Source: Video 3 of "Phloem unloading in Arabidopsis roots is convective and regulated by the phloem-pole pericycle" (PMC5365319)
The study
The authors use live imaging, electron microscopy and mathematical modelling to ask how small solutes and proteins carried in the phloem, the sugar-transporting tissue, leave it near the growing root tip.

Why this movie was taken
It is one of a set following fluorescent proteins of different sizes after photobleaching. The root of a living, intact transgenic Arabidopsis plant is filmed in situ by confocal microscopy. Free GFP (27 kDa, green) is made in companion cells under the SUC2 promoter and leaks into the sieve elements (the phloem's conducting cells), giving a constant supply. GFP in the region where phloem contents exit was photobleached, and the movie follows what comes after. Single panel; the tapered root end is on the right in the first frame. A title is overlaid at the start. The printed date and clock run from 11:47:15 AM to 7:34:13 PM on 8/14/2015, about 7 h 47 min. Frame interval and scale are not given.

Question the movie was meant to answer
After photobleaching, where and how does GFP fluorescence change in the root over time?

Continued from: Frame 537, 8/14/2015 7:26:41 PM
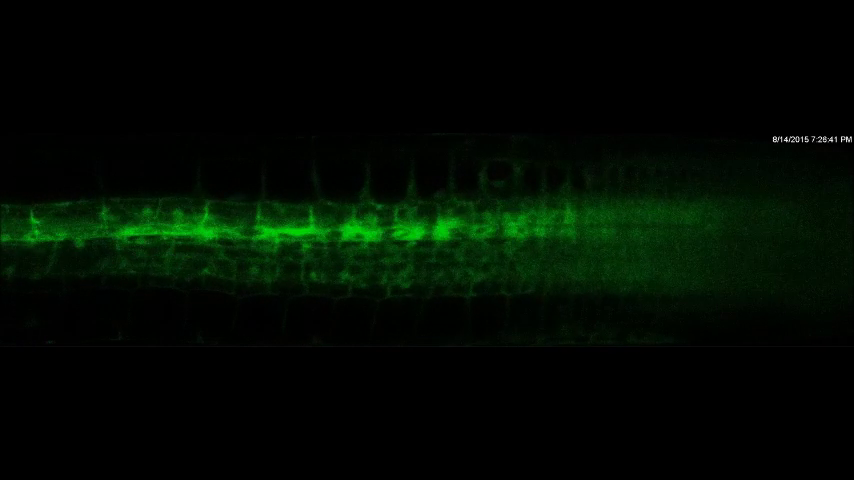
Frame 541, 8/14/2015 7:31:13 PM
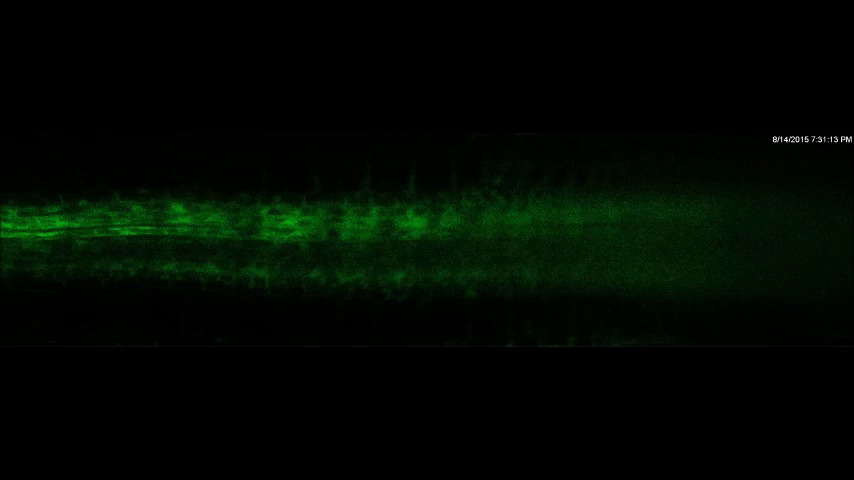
The phloem-fed core of the stele comes back into view, and GFP in it now continues well toward the meristem. Within about five minutes the vacuolated cell outlines and the brightest blocks give way to long, narrow, filled cells separated by dark lines. The general dimming is therefore mostly a new focal plane, not GFP loss. When a similar core was last visible, just after 5:08, signal fell steeply behind the front. Now moderately bright segments continue beyond the shootward core and grade into haze, which fits sustained phloem delivery and exchange through plasmodesmata.

A weaker, broken band runs along the opposite side of the stele, probably pericycle or cells near the second phloem pole. The darker strip between may include xylem, or cells out of focus.

Several gaps between segments stay at nearly the same axial positions although the cells in view differ, which strengthens the case for optical shading by overlying tissue. The outer cross walls scarcely move, and the meristem haze shows no gain.

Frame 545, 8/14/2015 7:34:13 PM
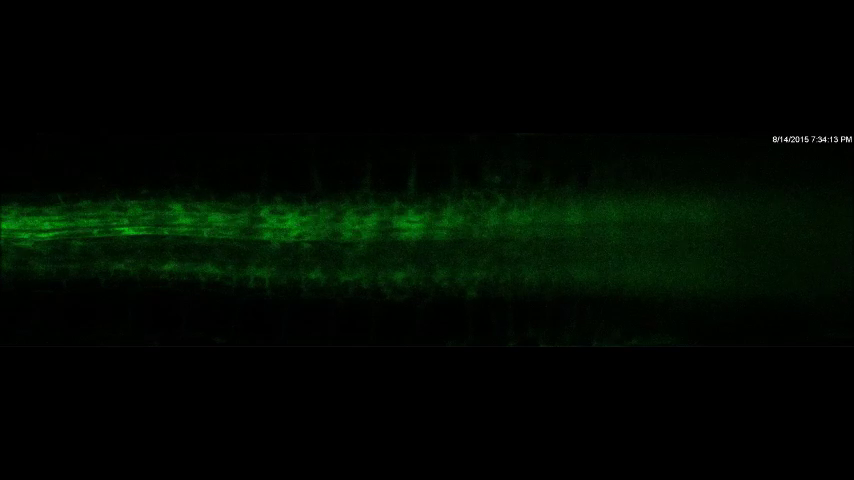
The unloading zone does not visibly change over these last three minutes: GFP stays concentrated in the phloem-fed core of the stele, continues through the segments toward the tip, and fades into the meristem. The bright cells and narrow dark lines hold their places. One stele cell gains a crisper outline and the files shootward shift slightly in contrast, which is no more than a small focus change would produce. Delivery, outward movement and dilution by growth therefore cannot be separated over so short a time.

Compared with the nearly black stele after bleaching, GFP returned first in isolated cells at the tipward end of the phloem, and later filled the stele from the shootward side and spread into adjacent cells, while outer tissues remain dim. The first cells relit within minutes, whereas spread across the inner tissues took hours. Delivery and entry into the first cells can therefore be fast, and onward movement from them, probably from phloem-pole pericycle, more likely limits the spread of this 27 kDa protein. Other work likewise places the bottleneck between that pericycle and the endodermis (PMC7210759). Growth, uneven bleaching and focus drift prevent a true rate being read from this movie.

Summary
Sieve elements bring companion-cell GFP toward the growing root tip, where it leaves through plasmodesmata into neighbouring cells. Because bleached GFP does not recover, returning signal reports fresh delivery or spread from unbleached cells.

At 11:47 AM the stele was nearly black, while the cap kept some GFP. From 11:50, GFP reappeared in a narrow axial file, probably protophloem sieve elements, and by 12:38 PM in patchy rows of cells on either side of it, probably phloem-pole pericycle. The front of the axial file advanced in two one-cell steps, just after 12:00 and at about 12:45, then kept its distance from the cap for as long as both could be followed. By 12:50 a broad cell beside the file lit up strongly. Between 1:13 and 3:41, signal built up in the shootward stele at first and spread as haze around the front. By 4:47 it was more even across the inner tissues in that plane, but at 5:08 another plane still showed a steep axial drop. From then until about 7:27, stele segments ahead brightened in order and haze reached into the meristem; outer tissues stayed dim.

The root elongated throughout, carrying labelled cells tipward, and repeated focus changes altered apparent brightness.

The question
GFP returns first at the tipward end of the phloem, in the axial file and single cells beside it, then through surrounding stele cells and from the shootward side, and finally as a weak gradient into the meristem. The 11:47 AM baseline, the bright single cells from 12:05 to 1:12 PM, the haze beside the strands at 2:48, and the 5:08 and 7:34 core views show this sequence. The cap showed no shootward spread, so it is an unlikely source.

The movie answers "where" clearly in outline, but "how" only partly. Single cells filling within minutes fit pulsed release through plasmodesmata, described elsewhere as batch unloading (PMC7210759), and the slower haze fits diffusion onward. Yet cell identities are inferred from position, and growth, focus drift and uneven bleaching prevent measured rates or separation of flow from diffusion.

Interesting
1. Early refilling was uneven: strongly lit cells sat beside nearly dark ones, and one broad cell filled within about ten minutes. Protein may enter pericycle cells in discrete batches. Confidence is moderate, as focus could exaggerate the jumps. Fast z-stacks with a pericycle marker, with and without callose induction there, would test it.

2. The front of the axial file stepped forward twice and then stopped at one cell, which stayed sharply bright past 3:41 and faded later, partly through defocus. The steps may mark maturing sieve elements joining the file, as another movie of this study shows for a dye; the last cell may be a terminal sieve element with little outlet. Confidence is moderate for the steps, low for the cause. Imaging with a sieve-element nuclear or ER marker, and photoactivating GFP in that cell, would test both.

3. GFP dropped sharply at the edge of the inner tissues, leaving outer cells dim even at 7:34 PM. The endodermis or pericycle may restrict outward movement, or GFP may simply be diluted or degraded. Confidence is moderate for the boundary, low for its cause. Layer-specific callose induction and photoactivated GFP, compared with a small dye, would distinguish these.

